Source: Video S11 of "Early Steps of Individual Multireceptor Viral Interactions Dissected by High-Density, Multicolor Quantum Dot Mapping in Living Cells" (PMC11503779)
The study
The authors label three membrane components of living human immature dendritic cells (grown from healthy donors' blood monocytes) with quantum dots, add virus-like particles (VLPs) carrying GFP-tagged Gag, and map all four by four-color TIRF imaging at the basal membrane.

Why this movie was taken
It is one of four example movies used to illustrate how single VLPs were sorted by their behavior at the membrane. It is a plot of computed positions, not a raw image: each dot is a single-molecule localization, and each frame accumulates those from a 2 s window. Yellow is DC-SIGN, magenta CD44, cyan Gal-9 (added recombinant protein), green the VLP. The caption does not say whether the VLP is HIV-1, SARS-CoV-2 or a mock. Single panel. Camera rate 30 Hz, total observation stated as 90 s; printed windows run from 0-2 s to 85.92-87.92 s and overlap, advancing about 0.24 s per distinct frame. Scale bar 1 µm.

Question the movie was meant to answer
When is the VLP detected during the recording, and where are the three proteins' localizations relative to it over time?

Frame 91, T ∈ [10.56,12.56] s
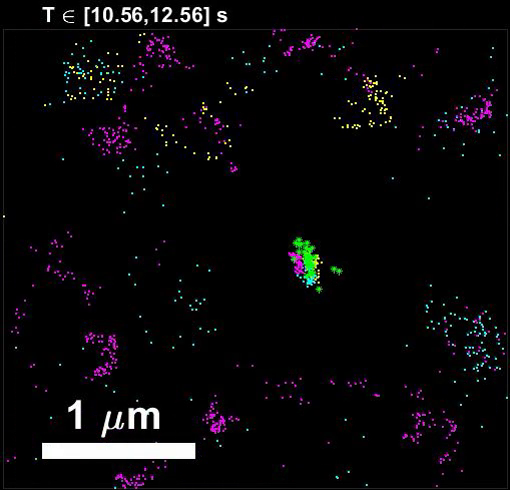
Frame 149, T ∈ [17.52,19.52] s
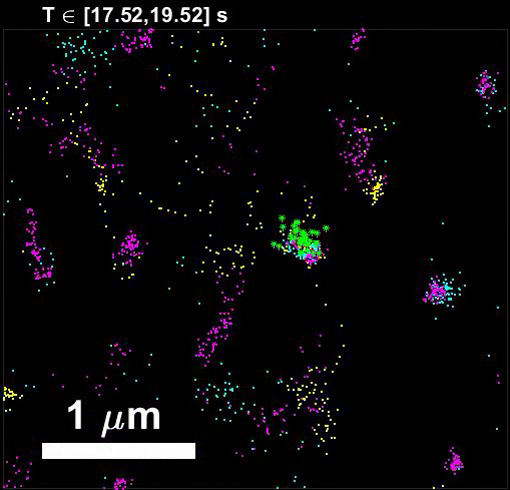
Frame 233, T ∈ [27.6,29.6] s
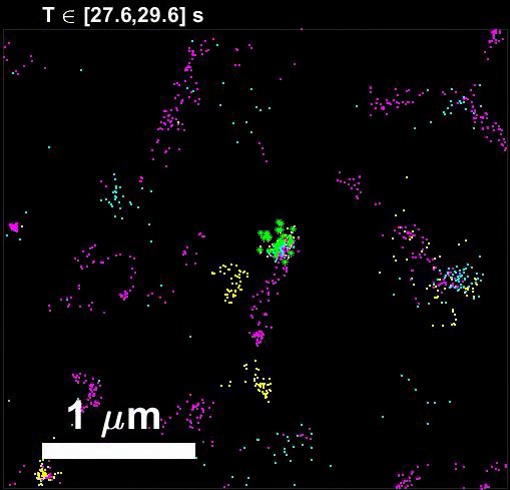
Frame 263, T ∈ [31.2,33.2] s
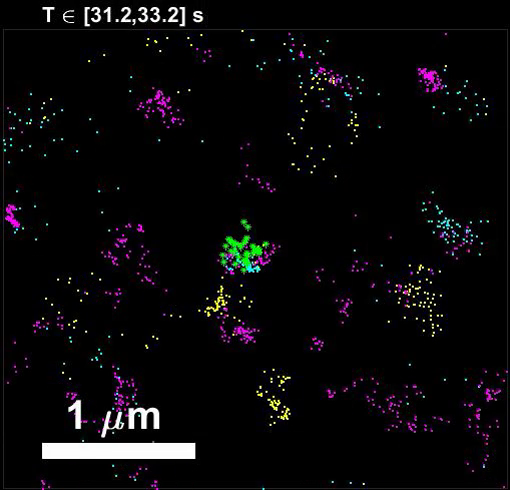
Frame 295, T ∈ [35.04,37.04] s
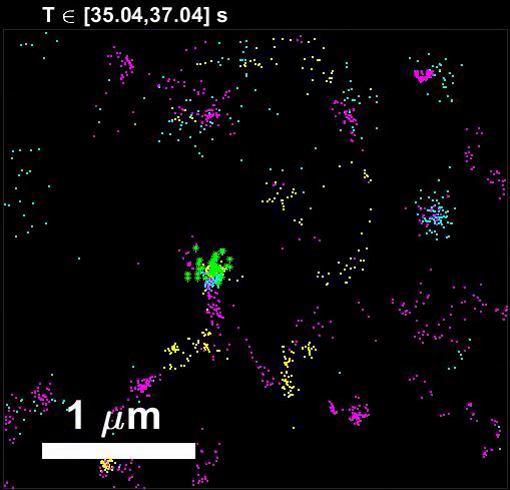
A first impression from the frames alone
A particle-free Gal-9 platform can apparently be followed for about 50 s while CD44 partners join and leave. A Gal-9-rich patch can be linked through the sampled windows from about 7-12 s to about 60 s, creeping more than 1 µm overall, mostly by short steps. It overlaps CD44 at about 14-24 s, is largely Gal-9 alone around 34-37 s, overlaps CD44 again at about 39-48 s, loses it near 49-51 s and regains it by 54-58 s. The notes treated such patches as short-lived, about 10 s at most. If this is one object, stable Gal-9 with exchanging CD44 is not specific to the particle, and the patch is the best internal control in the movie. A single labelled Gal-9 will always persist somewhere, so the informative measures are its confinement and its CD44 co-residence (inference).

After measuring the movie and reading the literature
One labelled Gal-9 followed for fifty seconds
In one movie, away from the virus-like particle, what looks like a platform of galectin-9 is best read as one quantum-dot-labelled galectin-9 wandering slowly for about 50 seconds, with CD44 signal beside it for about two-thirds of that time, above chance; whether different CD44 molecules take turns is untested.

Galectin-9 (Gal-9) binds sugars and can hold glycoproteins such as CD44. The first reader saw a Gal-9 patch, away from the virus-like particle, that lasted about 50 s while CD44 came and went, and called it a platform. The persistence and the CD44 sequence are there. The word platform is not supported.

What cannot be tested comes first. Each frame piles up 2 s of localizations, so camera-rate linking and brightness-step tests of a single emitter are impossible, and all patch results come from one track in one movie.

Using only newly appearing dots, at 0.24 s steps, the patch links from 8 to 63 s over a net 1.7 µm. None of 200 density-matched nulls lasted beyond 16 s. Against this, the strictest forward link breaks at 50 s, where a second Gal-9 track loosens nearby, so a hand-off is possible.

Only 7 of 227 steps exceed seven dots, and no 2 s window exceeds 61: about one localization per camera frame. One quantum dot is the simplest reading, and Gal-9 was coupled one-to-one. Unlabelled partners are invisible.

CD44 lies within 150 nm for 67% of the time, against 2-29% in 13 control paths. Three of eight bouts outlast the longest control bout of 5.5 s; five do not. Gal-9 and CD44 move together above null at 0.5-1.9 s but barely at 0.24 s, with only one null at 1.9 s. Gal-9 is not slowed by CD44. Bleed-through is unlikely, since the DC-SIGN channel is not enriched. A shared compartment is not excluded: registration error is 80-96 nm, and CD44 and DC-SIGN are also enriched together.

Exchange of CD44 molecules is untested. Two approaches and one departure fit it, but links are thin and dots blink.

Of two other movies able to test this, one repeats long Gal-9 links and CD44 enrichment and one shows neither. In two movies of three, then, long-lived Gal-9 tracks go with CD44 enrichment around Gal-9; in the main movie the track lies away from the particle.

The source paper reports persistence of about 30 s as a population average and co-diffusion before capture. Figs 1, 4 and 5 were not opened as images. Gal-9 organizing CD44 in dendritic cells is published. What is left is modest: CD44 bouts on one tracked Gal-9, useful as an internal control. Gal-9 at the particle is tighter (about 50 against 128 nm), though undercounted under the green symbols.

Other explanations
1. Hand-off between Gal-9 dots at least once (0.35). For: a second Gal-9 track about 0.4-0.7 µm away loosens at the same time at 47-50 s, and the strictest forward link stops at 50 s. Against: a bridge of dots, the backward link reaching the start, null maximum 16 s.

2. Multi-molecule Gal-9 assembly (0.1 as a visible assembly). Against: 7 of 227 steps exceed one emitter's count. Unlabelled Gal-9, or two dots inside one diffraction spot, cannot be excluded.

3. Chance CD44 overlap (0.1). Against: occupancy far above 13 control paths. For: 5 of 8 bouts are within the control range.

4. Bleed-through of Gal-9 into the CD44 channel (0.05). The paper states 5-10% crosstalk. Against: the spectrally nearer DC-SIGN channel is not enriched, instantaneous residuals correlate at only 0.19, and offsets scatter by about 80 nm.

5. Shared moving compartment rather than binding (0.4). Not excluded: registration error is 80-96 nm, and CD44-DC-SIGN is also enriched (1.6-1.9x within 75 nm in the 3 usable movies), so proximity need not be specific to Gal-9.

6. CD44 blinking instead of exchange (0.5). Not excluded.

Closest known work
Nearest opened: PMC11503779 (source). Same molecules; reports tripartite co-diffusion before capture and 3 s/30 s decay times. Left as new: CD44 occupancy and bout lengths around one particle-free Gal-9 track.

PMC12456409 (opened at passages): Gal-9 interacts with CD44 and controls its cluster size in human dendritic cells by dSTORM. Same pair; the data I saw there are cluster sizes, not joint trajectories.

PMC7548125 (opened at passages): single CD44 quantum-dot tracks alternate seconds-long immobile and mobile phases and curb bystander molecules in endothelium. No Gal-9 in what I read.

PMC5634555 (search abstract only): galectin-3 and integrin mobility by single-particle tracking. A lead, not a test.

PMC3759922 (search abstract only): correlated dual-colour trajectories as stronger evidence than overlap. A lead.

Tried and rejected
Density-peak tracking of whole 2 s windows broke the path into four pieces, so I used newly appearing dots. Random-seed survival failed as a control: a quarter of seeds lasted 45 s or more because they fall onto real long-lived Gal-9 tracks; block-shifted nulls replaced it. Slowing of Gal-9 by CD44 was tested and not found (97 nm with, 75 nm without). DC-SIGN was not enriched around Gal-9 beyond controls in the main movie. CD44 linking for exchange gave merged, thin links and could not decide between partners and blinking. Ratios from si_009 are meaningless because it holds only pre-selected clusters.

